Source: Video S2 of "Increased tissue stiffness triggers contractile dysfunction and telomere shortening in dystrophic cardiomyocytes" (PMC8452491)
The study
The authors differentiate human induced pluripotent stem cells from Duchenne muscular dystrophy (DMD, dystrophin-deficient) and control lines into cardiomyocytes, and compare their calcium handling, contractile force and telomeres. Force is measured by traction force microscopy on hydrogels with a stiffness chosen to mimic healthy (10 kPa) or fibrotic (35 kPa) heart tissue.

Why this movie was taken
It is the fluorescence channel of a control (not DMD) cardiomyocyte recording; companion movies show brightfield and a computed traction heatmap. Single cells are seeded on micropatterns that impose an elongated shape of about 7:1 length to width. Green dots are fluorescent beads embedded in the hydrogel; no cell label is described for this channel. Bead displacement reports hydrogel deformation, from which traction stress is calculated. Single panel, 100 frames. The control line, the gel stiffness of this recording, the frame interval and the scale are not stated, and no clock or scale bar is visible.

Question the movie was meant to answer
Do the beads in the gel move during the recording, and if so where, in which direction and with what timing?

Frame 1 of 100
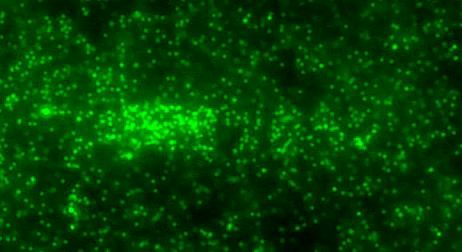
A single control cardiomyocyte, with dystrophin intact, should be gripping an elastic hydrogel here, although the cell itself is unlabelled and only the beads embedded in the gel report on it. In cardiomyocytes generally, an action potential opens L-type calcium channels, the entering calcium triggers release from the sarcoplasmic reticulum through ryanodine receptors, and calcium on troponin lets myosin pull on actin. SERCA and the sodium-calcium exchanger then clear the calcium and the sarcomeres relax. The 7:1 pattern encourages myofibrils to align lengthwise. Integrin adhesions carry their force to the gel, while dystrophin couples cortical actin through dystroglycan to the matrix and steadies the membrane under load. A beat should therefore draw beads near both cell ends inward along the long axis, and elastic recoil should return them during relaxation.

Beads are scattered throughout the gel, with a dense, bright stretch in a lengthwise band that continues more sparsely along the same axis. The companion brightfield shows the same bead field, and there the cell lies across both stretches. One cell end sits near the outer end of the dense band and the other at the far end of the sparser stretch, so the dense band marks only about half of the cell. Why beads crowd that half is unclear; uneven bead loading or focus could produce it. One frame cannot show whether the cell is relaxed or contracted, so these bead positions are only a starting reference, not a proven zero-force state.

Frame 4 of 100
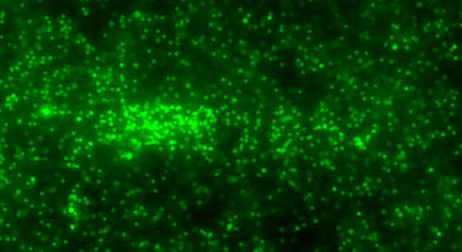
The cardiomyocyte contracts and pulls the gel inward from both ends. Beads under its end in the outer dense band and beads under its other end, at the far tip of the sparser stretch, start toward each other at frame 3 and are drawn in furthest at frame 4. Each end's beads move by only about 0.3% of the cell's length, almost purely along the long axis, while beads under the middle of the cell and in the surrounding gel stay put.

That opposed pair of pulls is what lengthwise myofibrils should produce. Sarcomere forces cancel along the middle and reach the gel at the adhesions near the ends. Both ends load in the same frames, so excitation probably spreads through the cell faster than one frame. The trigger is probably a calcium transient switching on cross-bridges, although calcium is not reported here. Most of the pull develops within two frames, but without a frame interval that speed cannot be put in seconds.

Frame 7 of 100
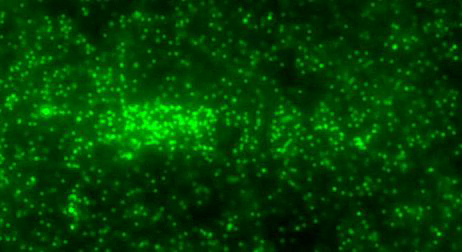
The cardiomyocyte relaxes and lets the gel spring back. Beads at both cell ends are already returning outward at frame 5, have lost most of their displacement by frame 6 and are back at their resting positions by frame 7. The two ends recoil together, and beads under the middle of the cell and away from it show no comparable movement.

Relaxation probably follows as SERCA and the sodium-calcium exchanger lower cytosolic calcium, troponin-tropomyosin blocks actin again and cross-bridges detach. The stretched gel then pulls the adhesions back to where they were. The full return shows that the gel is behaving elastically and that the adhesions did not slip under this load. The visible pull and release occupy about four frames, with the release slightly slower than the rise.

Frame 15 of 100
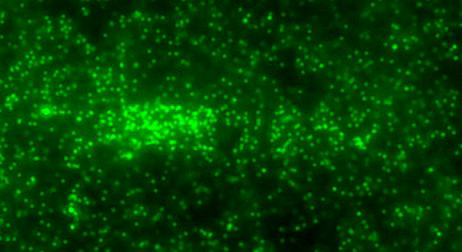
The cardiomyocyte rests between beats and then begins to contract again. From frame 8 through about frame 13 the beads at both cell ends hold their resting positions, which fits diastole, with few cross-bridges adding to resting tension. At frame 15 both end groups move inward along the long axis once more, to roughly half of the previous beat's displacement, while beads under the middle of the cell and in the surrounding gel stay still.

A second pull at the same two places makes it a repeated beat rather than a single twitch. The rest is longer than the pull and recoil together, leaving time for calcium to be cleared and the gel to unload completely. Spontaneous beating in iPSC-derived cardiomyocytes generally depends on slow diastolic depolarisation toward threshold, but electrical pacing would give the same alternation, and the beads cannot tell them apart.

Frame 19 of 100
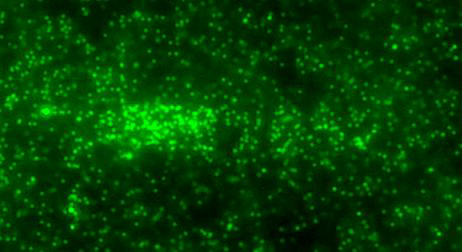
The cardiomyocyte completes its second beat. Beads at the two cell ends are drawn furthest toward each other at frame 16, 12 frames after the first peak, and then spring outward over frames 17 and 18 to lie close to rest at frame 19. The peak displacement, about 0.3% of the cell's length at each end, matches that of the first beat.

The close match suggests that each activation recruits a similar amount of cross-bridge force and that the gel and adhesions return it without loss. Beads under the end in the sparser stretch come back slightly later than those under the dense-band end this time, but the difference is too small to show a real delay between the ends. The bright cluster outside the dense band, beyond the cell, does not take part, so the strain stays concentrated near the cell's ends.

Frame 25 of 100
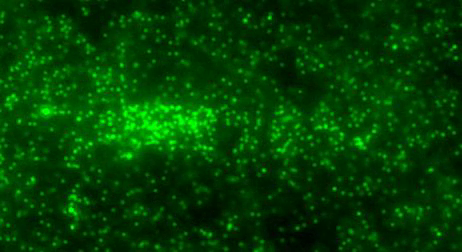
The cardiomyocyte rests, with beads at both cell ends holding their relaxed positions from frame 20 through frame 25. The short bead chains in the sparser stretch and the packed beads of the dense band keep their spacing, so no new pull reaches the gel.

This is the pause after the second beat, and it fits diastole. Cytosolic calcium is probably low, and troponin-tropomyosin probably keeps most cross-bridges off actin. The beads settle at the same spacing as in the pause before that beat, so the cell shows no measurable rise in resting tone from one beat to the next. Any constant tension held during the pause would not show, because the beads report only changes in load.

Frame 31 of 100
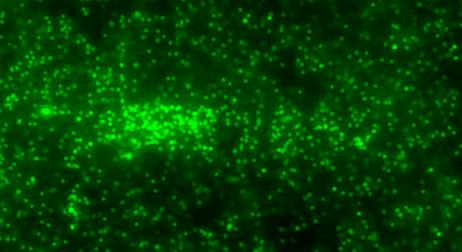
The cardiomyocyte delivers its third beat. After a still frame 26, with only a hint of movement at frame 27, beads under both cell ends swing inward at frame 28 and reach their furthest point at frame 29. They are halfway back by frame 30 and close to rest by frame 31. The pull again runs along the long axis and is concentrated near the base of the crosswise bead chain at one cell end and at the tip of the sparser stretch at the other.

The peak comes 13 frames after the second one, close to the first interval of 12, so the cell is beating in a regular rhythm. Each twitch occupies only about a third of the cycle. Such regularity fits either electrical pacing or a steady spontaneous pacemaker. The fixed sites of pull indicate that the same end adhesions carry the load in every beat.

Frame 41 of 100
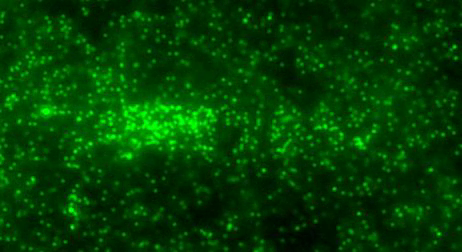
The cardiomyocyte rests and then starts its fourth contraction. Beads at both cell ends keep their relaxed positions from about frame 33 through frame 38, edge slightly inward at frames 39 and 40, and move sharply toward each other at frame 41, to nearly the size of the earlier peaks. Beads under the cell's middle do not follow.

The pause is again several frames long, as expected if calcium is cleared fully and the sarcomeres stay relaxed until the next activation. The small movement before the sharp pull could be the foot of the twitch caught between frames; a gradual rise in tension is a less secure reading, because the shift is only a little above the scatter at rest. Intact dystrophin probably helps steady the membrane against each pull, but it does not start a beat, and these beads do not report calcium or voltage.

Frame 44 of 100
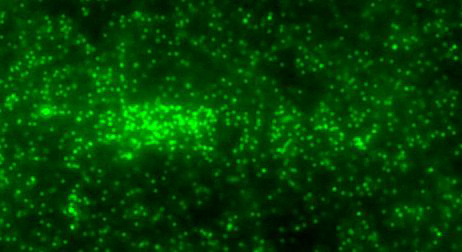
The cardiomyocyte reaches the peak of its fourth beat and relaxes. Beads at the two cell ends are furthest inward at frame 42, only slightly beyond frame 41, then recoil by more than half at frame 43 and lie near rest at frame 44. The bright cluster outside the dense band, beyond the cell, stays still, so the strain remains local to the cell's ends.

The top of this beat looks flatter and a little lower than the others, probably because the true peak fell between two frames. The beat comes about 13 frames after the third, which keeps the rhythm. Return to the same resting spacing again argues against slipping adhesions or tension left over from one beat to the next. The rapid release is consistent with prompt calcium removal and cross-bridge detachment, which this movie does not report directly.

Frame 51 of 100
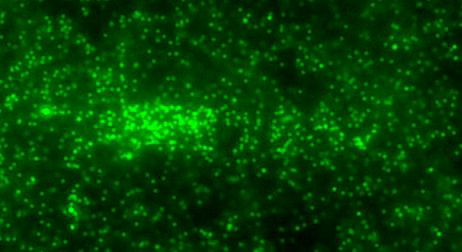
The cardiomyocyte rests through frame 51, in the pause that follows its fourth beat. Beads under both cell ends hold their relaxed positions from frame 45 onward. The ring of beads at the dense band's corner and the short columns just beyond it, which lie beneath the middle of the cell, are equally still, as they have been even during beats.

A still middle is expected because opposed pulls from the two halves balance there, so the cell's force has to be read at its ends. The pause again fits diastole, with low calcium and few cycling cross-bridges, and its spacing matches the earlier pauses, so resting tone shows no measurable drift. Four beats have now passed in about half of the recording.

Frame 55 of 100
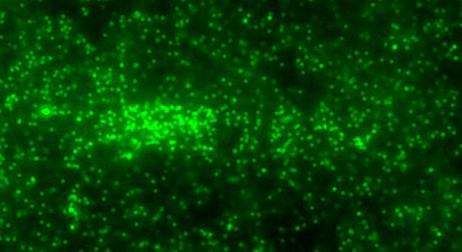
The cardiomyocyte begins its fifth beat and reaches its peak. Beads under both cell ends are still at rest through frame 53, move inward together at frame 54 and are furthest in at frame 55. The crosswise chain's base at one end and the tip of the sparser stretch at the other again mark the strongest movement, while the corner ring and lower-edge row, beneath the cell's middle, stay in place.

The peak arrives about 13 frames after the fourth, so the rhythm is unchanged. A rise of only two frames is far faster than adhesion remodelling or creep would produce and fits a wave of cross-bridge recruitment, probably set off by calcium release throughout the cell. The displacement lies within the range of the earlier beats, so the force delivered to the gel shows no clear fatigue.

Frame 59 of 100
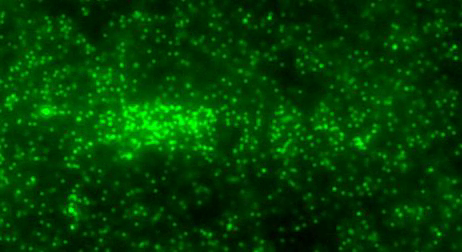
The cardiomyocyte relaxes from its fifth beat. At frame 56 the beads under both cell ends have already sprung more than a third of the way back, by frame 57 little displacement remains, and by frames 58 and 59 they sit at their resting positions. The recoil runs outward along the long axis, the reverse of the pull.

Force at the end adhesions therefore falls almost as quickly as it rose, probably because calcium is pumped away and cross-bridges detach while the strained gel pulls the adhesions outward. No tension change is left behind that the beads can show. Beads beneath the cell's middle, including the corner ring and lower-edge row, stay still through the release as they did through the pull.

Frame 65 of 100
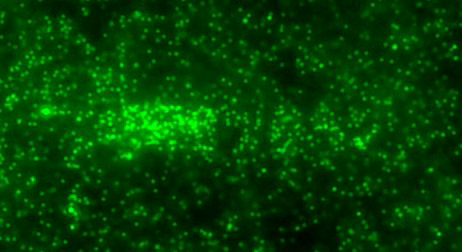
The cardiomyocyte rests through frame 65, with beads at both cell ends holding their relaxed positions throughout. The beads beneath the middle of the cell and beside its flank are just as still, with no inward shift and no recoil.

This is the diastolic pause after the fifth beat. Cross-bridge recruitment is probably low, and the gel is unloaded apart from whatever steady tension the cell keeps. The resting spacing matches the earlier pauses, so repeated beating has neither built up tone nor let the adhesions creep. The beads cannot show whether calcium or voltage is already changing ahead of the next beat.

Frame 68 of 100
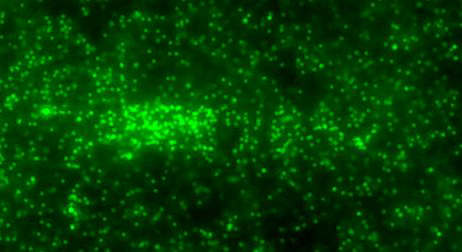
The cardiomyocyte contracts for the sixth time, and this is its largest pull so far. From rest at frame 66, beads under both cell ends move inward at frame 67 and reach their furthest point at frame 68, each shifted by about 0.35% of the cell's length toward the other. Beads under the middle of the cell and away from it stay in place.

The peak comes 13 frames after the fifth, so the rhythm holds while the size varies a little. Part of that variation may come from how close a frame falls to the true peak, since the twitch lasts only a few frames. A slightly larger calcium release in this beat is also possible. Both ends grow together, as they should when one set of lengthwise myofibrils loads both groups of adhesions.

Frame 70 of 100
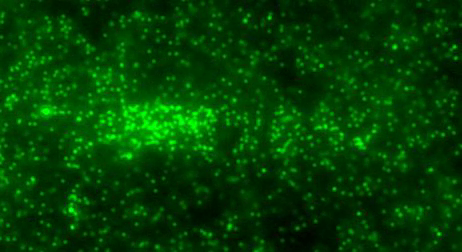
The cardiomyocyte is relaxing from its sixth beat. Beads under both cell ends are still drawn well inward at frame 69 and have recoiled further by frame 70, though they have not yet reached their resting positions, especially those at the tip of the sparser stretch.

The gel is pulling the adhesions outward as cross-bridges detach, probably while cytosolic calcium falls. The release takes a little longer to finish than after the fifth beat, which fits the larger displacement it starts from. Two frames cannot show whether the slower return at one end reflects the cell or the noise of such small bead movements.

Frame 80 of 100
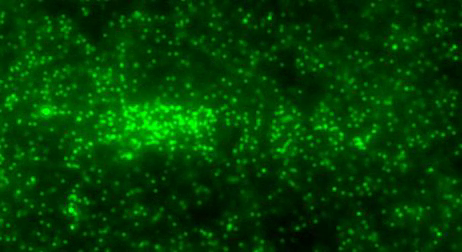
The cardiomyocyte finishes relaxing, rests, and starts its seventh contraction. Beads under both cell ends are back at rest by frame 72 and stay there through about frame 78. At frame 80 they move sharply inward again, those under the dense-band end to more than half of a full pull. Beads beneath the middle of the cell do not follow.

The pause fits diastole, with calcium probably low and cross-bridges mostly detached, and its spacing matches the earlier pauses within the scatter of the measurement. The larger sixth beat has therefore left no lasting tension or slip. The new pull begins about 13 frames after the last one did, so the cell is still keeping its rhythm, whether paced or spontaneous.

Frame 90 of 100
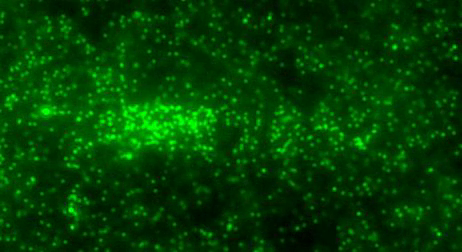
The cardiomyocyte completes its seventh beat and then rests. Beads under the two cell ends are furthest inward at frame 81, 13 frames after the sixth peak, recoil through frames 82 and 83, and are close to rest at frame 84. From there to frame 90 they hold their relaxed positions, as do the beads beneath the cell's middle and beside its flank.

One contraction, its release and most of a diastolic pause fall within these ten frames. The movement is again lengthwise, with no resolvable sideways pull, which fits aligned myofibrils loading the end adhesions. The cell passes through this cycle with the same timing as before, so calcium handling and the force that depends on it are probably also repeating consistently, although only the force reaches the beads.

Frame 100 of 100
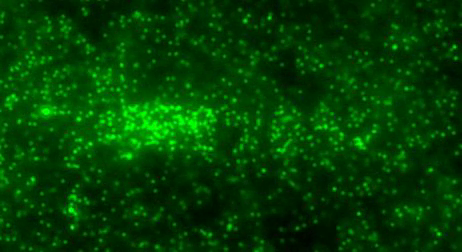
The cardiomyocyte beats for the eighth time and relaxes as the recording ends. Its end beads rest through frame 92, begin to move inward at frame 93, are furthest in at frame 95 and recoil over frames 96 to 98. By frame 100 those at the dense-band end are back at rest, while those at the tip of the sparser stretch lie very slightly inward, by an amount that slow drift in the image could explain.

The gel has now been pulled eight times, with peaks at frames 4, 16, 29, 42, 55, 68, 81 and 95, or about one beat every 13 frames. Each beat draws both ends inward together along the long axis and lets them go, while the middle stays still. The beads thus report a rhythmically contracting control cell with full elastic recoil. Calcium and voltage would need their own reporters, and the absolute force needs the gel stiffness and scale.

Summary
A cardiomyocyte beats when calcium released from the sarcoplasmic reticulum lets myosin pull on actin. Aligned myofibrils carry that force to adhesions, with dystrophin linking cortical actin to the matrix and steadying the membrane. The cell is unlabelled here, so the beads show only changes in its pull on the gel. The companion brightfield places the cell across the dense bead band and the sparser stretch beyond it.

The control cell beats eight times. Each beat draws the beads under both cell ends toward the middle, then lets them recoil to the same resting spacing. Beads under the cell's middle stay still, as expected where opposed pulls balance. The movement is small, about 0.3% of the cell's length at each end, and is easily missed by eye. Calcium release is the probable trigger but is not reported. Times can be given only as frame numbers, because the frame interval is unknown.

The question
Yes, the beads move. The movement is concentrated under the two cell ends: the outer end of the dense band and the far tip of the sparser stretch. Both groups move inward along the long axis, in opposite directions, with no resolvable sideways component, and fade to nothing under the middle and away from the cell. The ends move in the same frames. Peaks fall at frames 4, 16, 29, 42, 55, 68, 81 and 95, a beat about every 13 frames. The pull takes about two frames to rise and two to four to release, with a still pause between beats. The computed traction companion shows two hot spots, also near the two ends, pulsing in the same rhythm. In other work, paced iPSC-derived cardiomyocytes on 7:1 patterns also displace beads most near the cell ends (PMC5884520). The gel stiffness, scale and pacing are not stated, so force, speed in seconds and beat rate cannot be given.

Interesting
1. The rhythm is steady, with intervals of 12 to 14 frames. A similar pipeline paces cells at 1 Hz and records about 7 seconds (PMC11208611); if this recording did the same, 100 frames would fit that length. That is a guess. The acquisition log, or a recording without stimulation, would separate pacing from spontaneous beating.

2. Bead spacing returns almost fully after each beat, so adhesions do not slip and tone does not build up measurably. I am confident of the return, but not of how much constant tension remains. Detaching the cell, or inhibiting myosin with blebbistatin, would show whether beads spring back from a held load.

3. Recoil looks quicker in these beads than in the traction companion, where the signal takes about five frames to fade. Video compression may erase the last small movements here. In the companion DMD bead recording, beads also move rhythmically but return more slowly. That fits slower relaxation, perhaps from slower calcium removal, but it is one cell of each kind. Uncompressed bead tracking with calcium imaging in many cells on both gels would test it.

